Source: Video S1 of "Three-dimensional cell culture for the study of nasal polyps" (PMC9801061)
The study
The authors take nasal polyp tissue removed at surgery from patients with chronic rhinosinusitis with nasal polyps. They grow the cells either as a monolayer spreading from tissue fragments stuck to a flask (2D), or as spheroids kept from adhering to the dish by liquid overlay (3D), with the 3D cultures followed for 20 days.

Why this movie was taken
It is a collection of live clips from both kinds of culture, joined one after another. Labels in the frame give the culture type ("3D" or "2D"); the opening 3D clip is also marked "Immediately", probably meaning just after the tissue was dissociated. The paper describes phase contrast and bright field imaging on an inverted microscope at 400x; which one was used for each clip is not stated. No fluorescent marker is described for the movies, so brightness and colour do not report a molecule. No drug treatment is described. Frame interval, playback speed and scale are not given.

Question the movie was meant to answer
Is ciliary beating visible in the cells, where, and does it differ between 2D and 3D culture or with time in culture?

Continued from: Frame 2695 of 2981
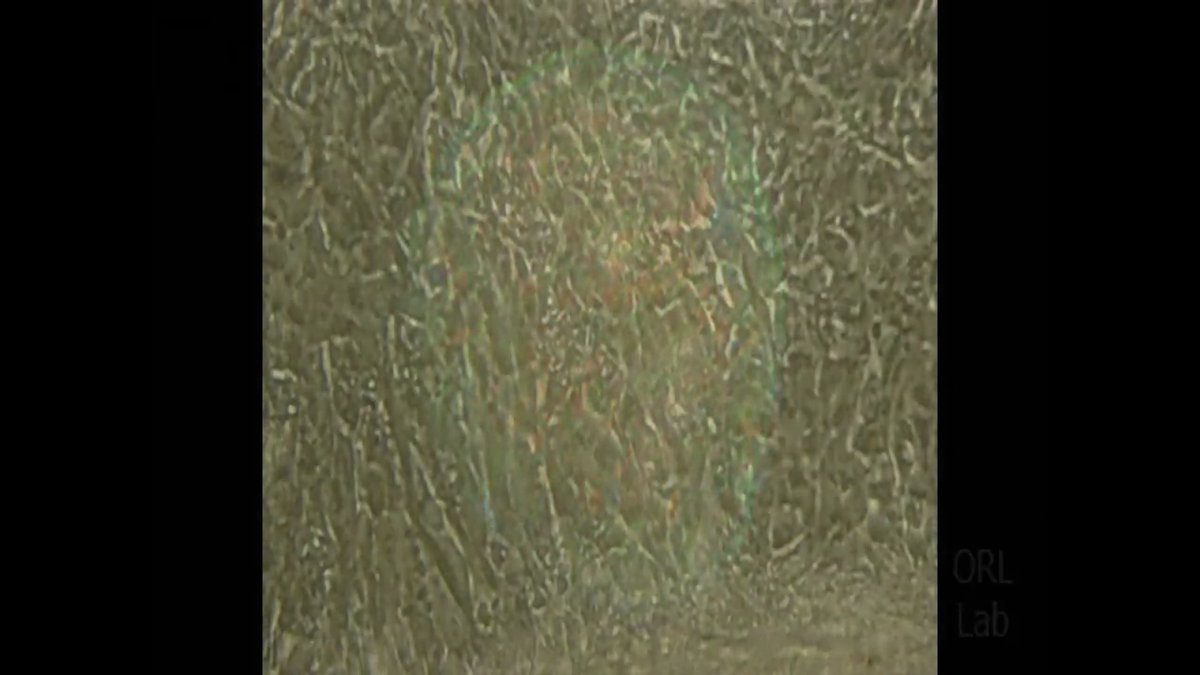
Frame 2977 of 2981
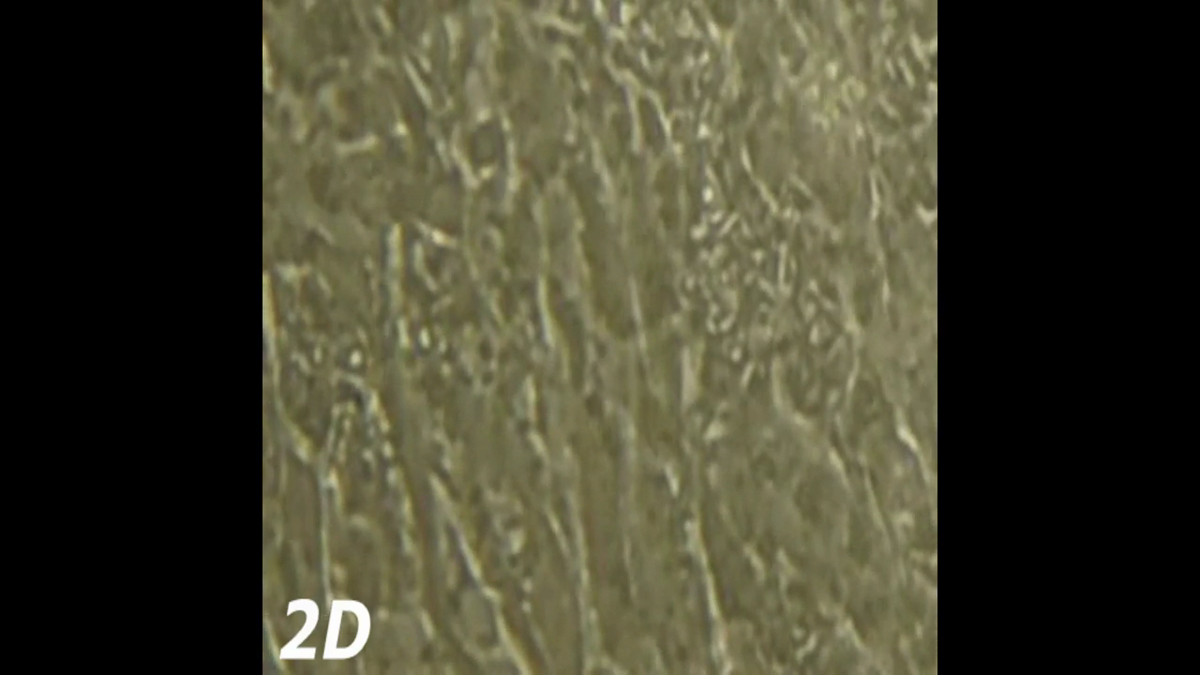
Rhythmic flicker in a few small spots is the most direct sign of beating cilia in the movie, and it comes from the crowded layer now labelled as 2D culture. Two patches between the long cells, beyond the central refractile knot, change and return to nearly the same pattern about every 30 frames, in the wide view and again in the close view. A hazy group of rounded bodies nearby flickers more strongly but less regularly, with short streaks rearranging below two bright bodies. The whole field sways a little, yet once that is allowed for, the knot and the aligned cells stay steady, so focus or compression cannot explain changes confined to these spots. Localised, repeated motion among otherwise still cells fits cilia on a few surviving epithelial cells. The real strokes may be faster than the rhythm seen, because coarse sampling folds fast beats into slower ones.

The long cells keep their borders and neighbours, with no visible migration or division, as expected of cells anchored to plastic over a short clip. Their spindle shapes and parallel packing favour stromal fibroblasts or flattened epithelium. The apparent enlargement is a dissolve to a closer view, not growth.

So 2D culture retains scattered beating sites, probably ciliary, on cells that cannot move, whereas in 3D the freed aggregates themselves turned.

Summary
Ciliated airway cells normally beat with dynein-driven cilia. Anchored to plastic, polyp cells tend to spread; unattached, they hold on to one another through junctions and cortical tension. Just after dissociation, a loose cell group spins clockwise through at least a full turn, half a turn per 190 frames or so (frames 1–531). At day 1 compact aggregates are present; one lurches toward its bulged end and returns, while its neighbour holds still (frames 671–691 and about 896). At day 7 an aggregate spins continuously, about two turns at one per 115 frames (frames 976–1215). The day 10 spheroid turns only some 5–10 degrees (frames 1251–1431). By day 15 a thin-walled cyst encloses a probably fluid-filled space and drifts as one body with a turn of about 6 degrees (frames 1591–1901). At day 20 a lopsided cyst turns slowly the other way, about 16 degrees (frames 2101–2416). These may be different aggregates, so they are not one followed history. A stained reconstruction, turned only by viewpoint, shows packed, polygonal cells (frames 2443–2695). In 2D, of unstated age, long cells form a crowded, aligned layer with no migration or division seen, among which a few small spots flicker, two of them rhythmically (frames 2711–2977).

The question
Partly yes. Individual strokes and a ciliary fringe are not resolved in either culture. In 2D, two small patches between long cells repeat their pattern about every 30 frames, and a hazy group nearby flickers more strongly but less regularly, while surrounding cells stay steady; these are probably beating cilia on scattered cells. In 3D the evidence is whole-body motion: sustained spinning of the fresh group and the day 7 aggregate, as healthy nasal explant spheroids do when their outward cilia beat (PMC5364668). The day 1 lurches, and the slow turns at days 10 to 20, are weaker evidence that currents could also produce. So beating seems to show as local flicker in 2D and as rotation in 3D, a difference that anchorage alone could cause. Fast rotation is seen early and at day 7 but not at days 10 to 20. Because the aggregates differ and playback speed is unknown, this does not prove that beating declined; cilia may face inward, be fewer or be less coordinated. Beat frequency cannot be read, since the sampling available may fold fast strokes into slower rhythms.

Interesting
1. The day 7 aggregate spins fast, whereas the day 10 spheroid and the hollow cysts of days 15 and 20 barely turn (frames 976–2416). Cilia could be lost, turned inward, or poorly aligned so that their torques cancel; in other nasal spheroids some beat without rotating (PMC5364668). The difference in motion is fairly certain, its cause is not. Test: follow one aggregate for 20 days with high-speed imaging, then stain for acetylated tubulin and ZO-1.

2. The walls of the day 15 and 20 cysts are thin in places and thick elsewhere, and in the stained spheroid borders converge on internal seams (frames 1525–2497). Luminal pressure may stretch some cells, and narrow lumens could hide inward-facing cilia; folded layers are an alternative. Confidence is low. Test: optical sections with apical, basal-cell and ciliary markers, and block fluid secretion.

3. The 2D layer combines aligned spindle cells with a few flickering spots, and the conspicuous refractile knot is not one of the main ones (frames 2711–2977). Stromal or flattened cells may surround small surviving ciliated cells. Confidence is fairly high for the localised flicker, moderate for cilia as its cause. Test: high-speed imaging of the spots, then acetylated tubulin, vimentin and E-cadherin staining of the same field.

